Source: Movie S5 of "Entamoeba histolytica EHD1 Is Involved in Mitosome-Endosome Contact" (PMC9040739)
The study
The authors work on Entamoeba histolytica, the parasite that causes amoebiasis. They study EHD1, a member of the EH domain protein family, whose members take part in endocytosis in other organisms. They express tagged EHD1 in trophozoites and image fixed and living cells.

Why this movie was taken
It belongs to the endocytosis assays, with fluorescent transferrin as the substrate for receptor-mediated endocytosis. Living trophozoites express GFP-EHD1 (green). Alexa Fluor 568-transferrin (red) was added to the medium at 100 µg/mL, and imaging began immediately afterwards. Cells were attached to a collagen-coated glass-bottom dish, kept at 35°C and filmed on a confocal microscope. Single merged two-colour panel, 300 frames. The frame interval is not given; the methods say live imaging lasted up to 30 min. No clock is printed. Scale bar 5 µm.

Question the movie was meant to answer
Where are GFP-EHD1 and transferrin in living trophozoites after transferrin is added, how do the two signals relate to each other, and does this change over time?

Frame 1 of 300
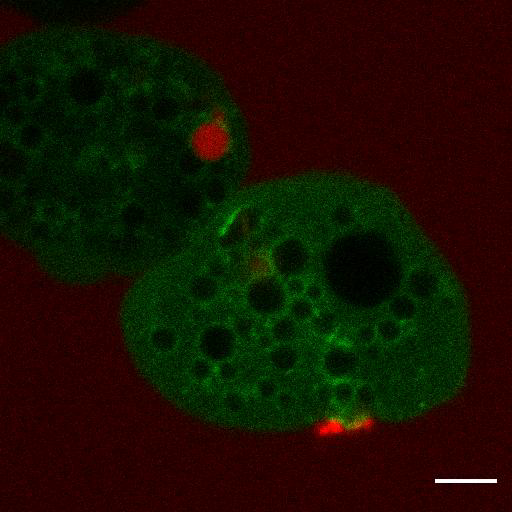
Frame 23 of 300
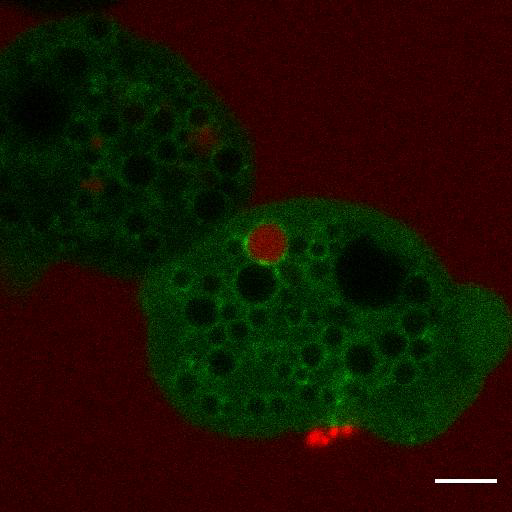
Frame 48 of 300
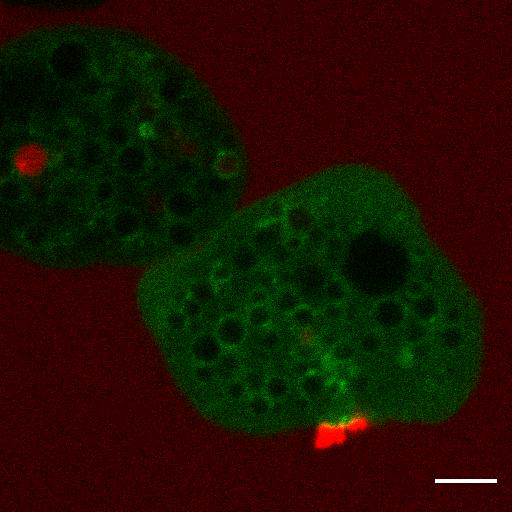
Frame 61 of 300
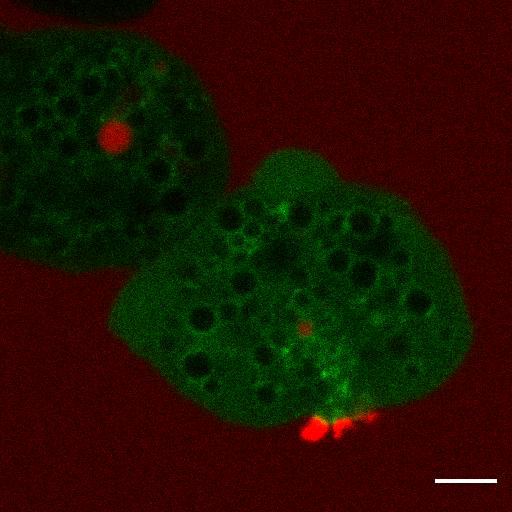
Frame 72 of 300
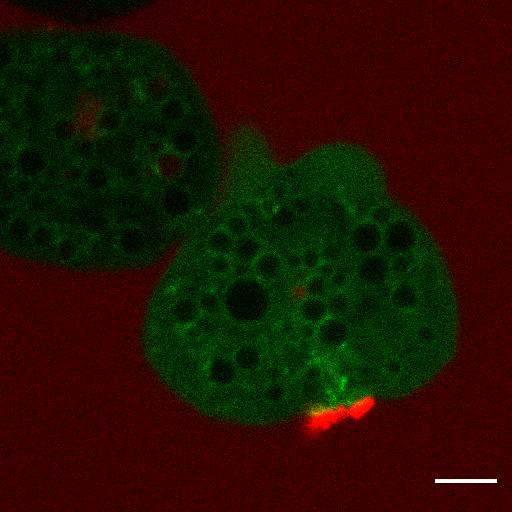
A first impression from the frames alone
EHD1 zone stays anchored under surface transferrin that is never seen to enter. Frames: GFP-EHD1 forms a loose trail of patches and small rims, then a column (about frame 72), then a compact focus (about 175-223), then a looser patch zone to frame 300. It stays at the aggregate while the body rounds, spreads and blebs. Overlap lines only the aggregate's cell-facing side, and no cargo-filled vesicle separates. Known: EHD proteins in other organisms remodel endosomal membranes and support recycling. Inference: this could be stalled endocytosis, slow uptake too small to resolve, or a membrane-recycling hub at a rear-like pole. A focus lasting the whole movie is unlike a brief endocytic coat.

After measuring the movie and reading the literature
Membrane protein gathers inside a clump of transferrin
In one of two amoebae carrying a surface clump of fluorescent transferrin, the membrane-shaping protein EHD1 stayed concentrated just inside the clump through most of the movie, and no bright piece of the clump was detected entering the cell; the authors had already reported the overlap itself.

The tests needed for a mechanism (cytosolic GFP, inert clumps, a surface quencher, FRAP and volumes) are not in the files, and two checks run after the first submission came out partly against it.

What is seen is solid for one cell. Just inside the transferrin clump on the lower amoeba, GFP-EHD1 averages 1.85 times the cell median, against 0.90-1.20 around the rest of the rim. That sector ranks first in every frame from 76 to 275 and in 60-68% of the opening and closing 25 frames. It is a loose trail at first, a focus about 3.3-4.3 times the median in frames 161-251, then looser. Overlap is confined to the cell-facing side: outer saturated pixels have green of 5-7, inner ones 34-107. Through frame 240 no cytoplasm patch elsewhere is as bright, though cytosolic GFP was not supplied.

Of two cells with a clump, both show EHD1 lining its inner face. Only one has the deep zone: under the second clump the shell is 1.09 times the median against 1.00 elsewhere, above every other window in 18 of 33 frames and below average in others. The four other movies opened contain no surface clump, so repetition is untestable.

Visible entry was searched for. Within 22-80 px of the clump there were no red spots in frames 1-81 and four weak unlinked ones later. Bright synthetic spots were recovered 150/150, but dim small ones only 69/150. "Never seen to enter" therefore holds for bright in-plane carriers, not for all uptake.

Is the clump at the rear? Late in the movie, yes: protrusion lies mainly on the opposite side in 13 of 14 intervals. Earlier it does not, 9 of 19, although the EHD1 zone was already strong. Structures move inward from the zone. E. histolytica carries bound ligand to its uropod (PMC3071361), and the paper links EHD1 to PI(4,5)P2, a lipid cited at uroids. I put a pole-associated EHD1 membrane pool at 40% and local recruitment by the clump at 30%; slow or hidden uptake takes 20%. Zone strength does not follow clump area. S2 shows patches without transferrin, but after 24 h of induction, when fixed cells also carry bright EHD1 clumps (Fig 7A).

The nearest paper is the source itself, which reports the transferrin-EHD1 spots and suggests recycling. What remains is a measured time course in one cell and a limited uptake test. Interest is accordingly low. Mock-GFP cells with inert and transferrin-coated clumps, filmed in volume, would be the next step.

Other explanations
(1) The clump or its receptors recruit EHD1 locally. For: membrane crescent under both clumps (2 of 2), and in the second cell it follows the clump. Against: deep zone in only 1 of 2; no dependence on clump area (rho -0.11); delay confounded by focus. About 30%.
(2) Stalled or slow endocytosis, or small/dim uptake. For: Fig 8B shows a red-yellow body inside another cell; dim small spots would be missed about half the time (69/150 found). Against: no spot in frames 1-81, 4 weak unlinked in 82-300. About 20%.
(3) EHD1 membrane store unrelated to transferrin, or an overexpression/MVB effect. For: S2 patches without transferrin, mostly opposite protrusion (1 of 1 cell); bright clumps at 24 h induction in Fig 7A. Against: S2 patches lie deeper (31-56 px) and do not line the membrane; crescents here sit under clumps. About 7%.
(4) Bleed-through, saturation or cytoplasm thickness. Against: outer-side green 5-7 and zone brighter than all other patches to frame 240. No cytosolic GFP movie, so not closed. About 3%.

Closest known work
Nearest: PMC9040739 (source, opened): same movie, same co-accumulation, same recycling suggestion. Left over: measured time course in one cell, one-sided overlap in two, a limited test for uptake.
PMC3071361 (opened, passages): bound Con A collects at the E. histolytica uropod, with some internal spots. Same: ligand at the rear. Differs: Con A, and no EHD1 in the passages found.
PMC4450225 (opened, passages): trophozoites bind and internalise holo-transferrin and lactoferrin; no EHD1 or lasting surface clump in passages read.
PMC13282721 (opened, passages): EHD1 in mammals regulates recycling, including transferrin receptor, and endosomal fission; lists the source paper.
PMC6563779 (abstract only): PI(4,5)P2 at the E. histolytica plasma membrane.

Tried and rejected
First submission claimed the clump marks the rear from a pooled pixel count; splitting by time gave 9/19, 10/14, 13/14, so the claim is narrowed and the probability lowered from 60% to 40%. It also leaned on the second cell; measuring its deep zone gave only 1.09x. S2 as a clean no-cargo comparison is weakened by 24 h induction. Segmentation in a check was corrupted by the scale bar; replaced by a check. Bleed-through disfavoured. No frame pair met the duplicate threshold. Proportionality to clump area rejected. The small red vacuole near frame 47 was not seen to leave the clump. The vacuole near frame 130 looks like a larger one entering focus. Red background rises 42 to 68 then falls to 38, so clump area is not a clean measure of bound transferrin.

